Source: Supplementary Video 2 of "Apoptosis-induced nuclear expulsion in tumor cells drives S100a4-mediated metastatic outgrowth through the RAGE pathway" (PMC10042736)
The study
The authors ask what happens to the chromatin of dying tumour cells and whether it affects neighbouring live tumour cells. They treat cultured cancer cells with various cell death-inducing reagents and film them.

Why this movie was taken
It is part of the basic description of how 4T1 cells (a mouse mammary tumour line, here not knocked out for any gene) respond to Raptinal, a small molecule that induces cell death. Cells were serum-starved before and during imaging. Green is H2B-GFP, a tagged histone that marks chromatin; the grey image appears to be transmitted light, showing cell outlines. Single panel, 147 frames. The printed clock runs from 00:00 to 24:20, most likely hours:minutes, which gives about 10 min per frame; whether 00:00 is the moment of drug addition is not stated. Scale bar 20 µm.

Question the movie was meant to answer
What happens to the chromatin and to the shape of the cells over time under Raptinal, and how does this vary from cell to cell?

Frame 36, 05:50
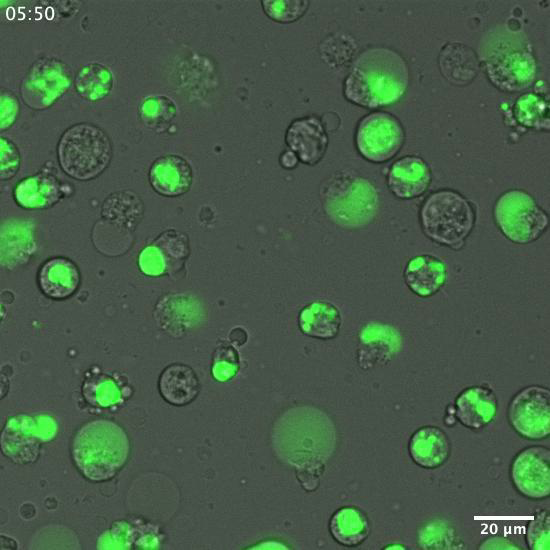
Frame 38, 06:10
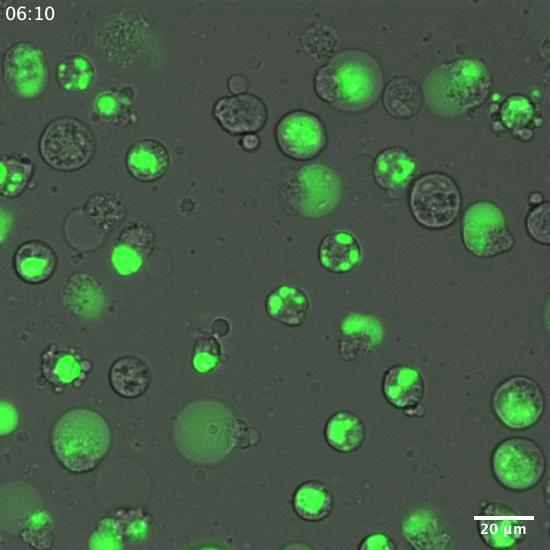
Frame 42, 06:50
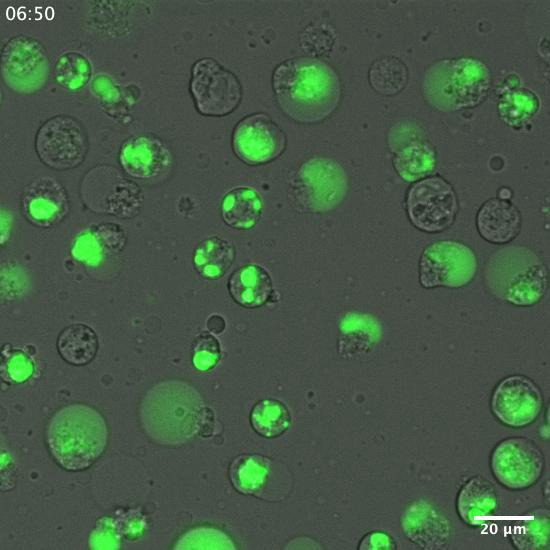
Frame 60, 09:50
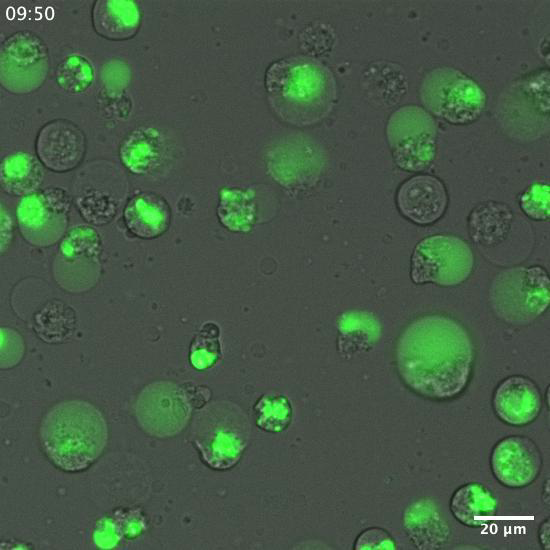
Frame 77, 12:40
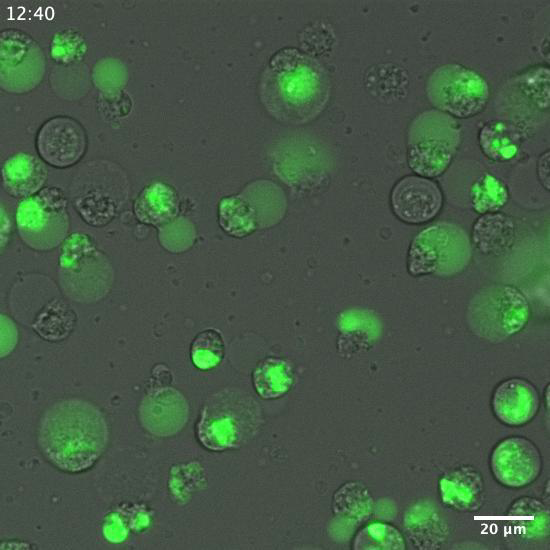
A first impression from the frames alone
The lytic bubble forms empty, and chromatin enters it later as a separate step. Frames: several cells lose their dark margin and form a bubble almost free of H2B-GFP. The signal then rises in the bubble over tens of minutes (frames 38-42) to hours, while the compact pieces in the cell body dim or blur. In one cell a brighter tongue of signal lies at the neck during filling. Established: membrane failure lets water and ions in, and chromatin expands when its charge or cross-linking changes. Inference: the bubble is a membrane blister made by water entry, and chromatin is pushed or swells into it through a local breach. The delay between the two steps would be the time needed to decompact chromatin, by histone modification, DNA cutting or lamina loss. Swelling chromatin alone cannot have inflated a bubble that was still empty.

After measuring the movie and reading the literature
In some dying cells balloons precede histone filling
In 6 of 10 dying mouse breast cancer cells that I followed, a pale membrane balloon formed before the tagged histone entered it, and in one movie of cells lacking the enzyme Padi4 most balloons (18 of 20) stayed empty or nearly so; the cause is untested.

What is missing comes first. No movie carries a membrane, permeability, lamin or DNA marker, and there is no rescue or z-stack. The order of events can be seen; its cause cannot.

Dying 4T1 cells under Raptinal shrink and break up, and many then raise a clear round blister. I followed ten labelled cells, chosen by hand. In six the blister is pale before H2B-GFP enters it. The clearest has a sharp rim at zero signal, then fills over about three hours while doubling in radius. A second fills over about an hour. A third stays at the floor for about an hour and then rises more than tenfold. Three more show smaller or partly overlapping lags. One is judged by eye only. The first reader's lead cell is not resolved, being out of focus. Two cells contradict the rule: their compact nuclei become a green sphere or fan within one frame, with no empty stage. So there appear to be two routes, and the title holds for some cells only.

Under the ionophore A23187, three of three cells followed show a pale blister or rim before the nucleus spreads. In only one does signal then enter that space. In another the nucleus swells on the opposite side, and in the third the far side of the blister is still dark at the last frame measured.

Padi4-knockout cells under Raptinal also raise many clear blisters. At 16:30, 18 of 20 knockout blisters read 5 units or less, against 5 of 20 in wild type, where the other 15 read 18-83. Three of those five belong to unlabelled cells. Nuclei are comparably bright. Two knockout blisters carry signal, and knockout cells under navitoclax show some halos. This is one field per genotype, so clone or field effects remain possible.

The reader's inference that swelling chromatin did not inflate a still-empty blister is supported where the empty stage is seen. Water entry, a local breach, and decompaction setting the delay are untested. Whether chromatin or freed histone fills the blister cannot be told.

In the text passages and figures examined, the source paper measures chromatin and does not describe the blister. The nearest paper opened reports swelling and DNA release together in starved HeLa cells; in neutrophils chromatin swelling comes first. What remains new is the empty interval and its persistence in knockout cells, within a limited search.

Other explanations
1. Focus. Against: in B the rim is sharp at net 0 and later equally sharp at 20; F holds 4-6 for about an hour with a visible rim. For: D and early A are defocused. 7%.
2. Compression or display floor hides dilute early GFP. For: blocky colour, floor about 4-6 units; H rises only from 4 to 13. Against: A and F climb more than tenfold. It may lengthen a lag; 10% as the whole explanation.
3. Chromatin swelling inflates the bubble. For: two cells become green spheres within one frame, and A23187 cell p1 swells within its rim in about 10 min (0-3 to 30, f6-7). Against: empty-first cells, unlabelled cells, knockout bubbles. Likely a second route in some cells; 15% as the general initiator.
4. Free histone or nuclease-cut nucleosomes diffuse out. For: smooth fill with a sharp edge. Against: knockout cells show apoptotic blebbing and compact nuclei yet mostly do not fill. Not separable, about 45%.
5. Clone, brightness, time-of-death or field difference rather than Padi4. One knockout field and no rescue; about 35%.

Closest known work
Nearest: PMC4649531 (opened in passages). Starved HeLa cells shrink, then swell abruptly and release DNA; Cl- entry and water pressure are proposed to squeeze chromatin out. Same: caspase death, swelling, proposed water-driven release. Differs: DNA release 'coincided with the beginning' of swelling; no empty stage or Padi4 test in the passages read.
PMC6138659 (opened in passages): in neutrophils chromatin swells first, fills the cell and ruptures the membrane; opposite order.
PMC12317086 (opened in passages): nuclear expulsion proteomics; nothing on bubbles in passages found.
PMC7502743 (opened): actin timing in NETosis; cites the Thiam et al. paper, which the search did not return.
Search openings only: PMC10657445, PMC5216131, PMC12401683 (swelling and rupture in secondary necrosis); PMC3463874, PMC6817590 (PAD4 decondenses nuclei).
Left as new: the empty interval timed in single tumour cells, and pale balloons persisting in Padi4-knockout cells.

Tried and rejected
Circle fitting for cell D failed and was discarded. E patches in a check missed the bubble and were repeated. An earlier reading that an A23187 bubble fills at f24 was withdrawn: the patch lay near the nucleus, and the far side of the bubble reads 0 through f28. Bleed-through was rejected by dark unlabelled-cell bubbles. Loss of GFP from the body was not measured because of saturation. Knockout navitoclax MOESM14 has no transmitted light. A comparison at unmatched times was replaced by one at 16:30 in both genotypes. No random or blinded census was made.

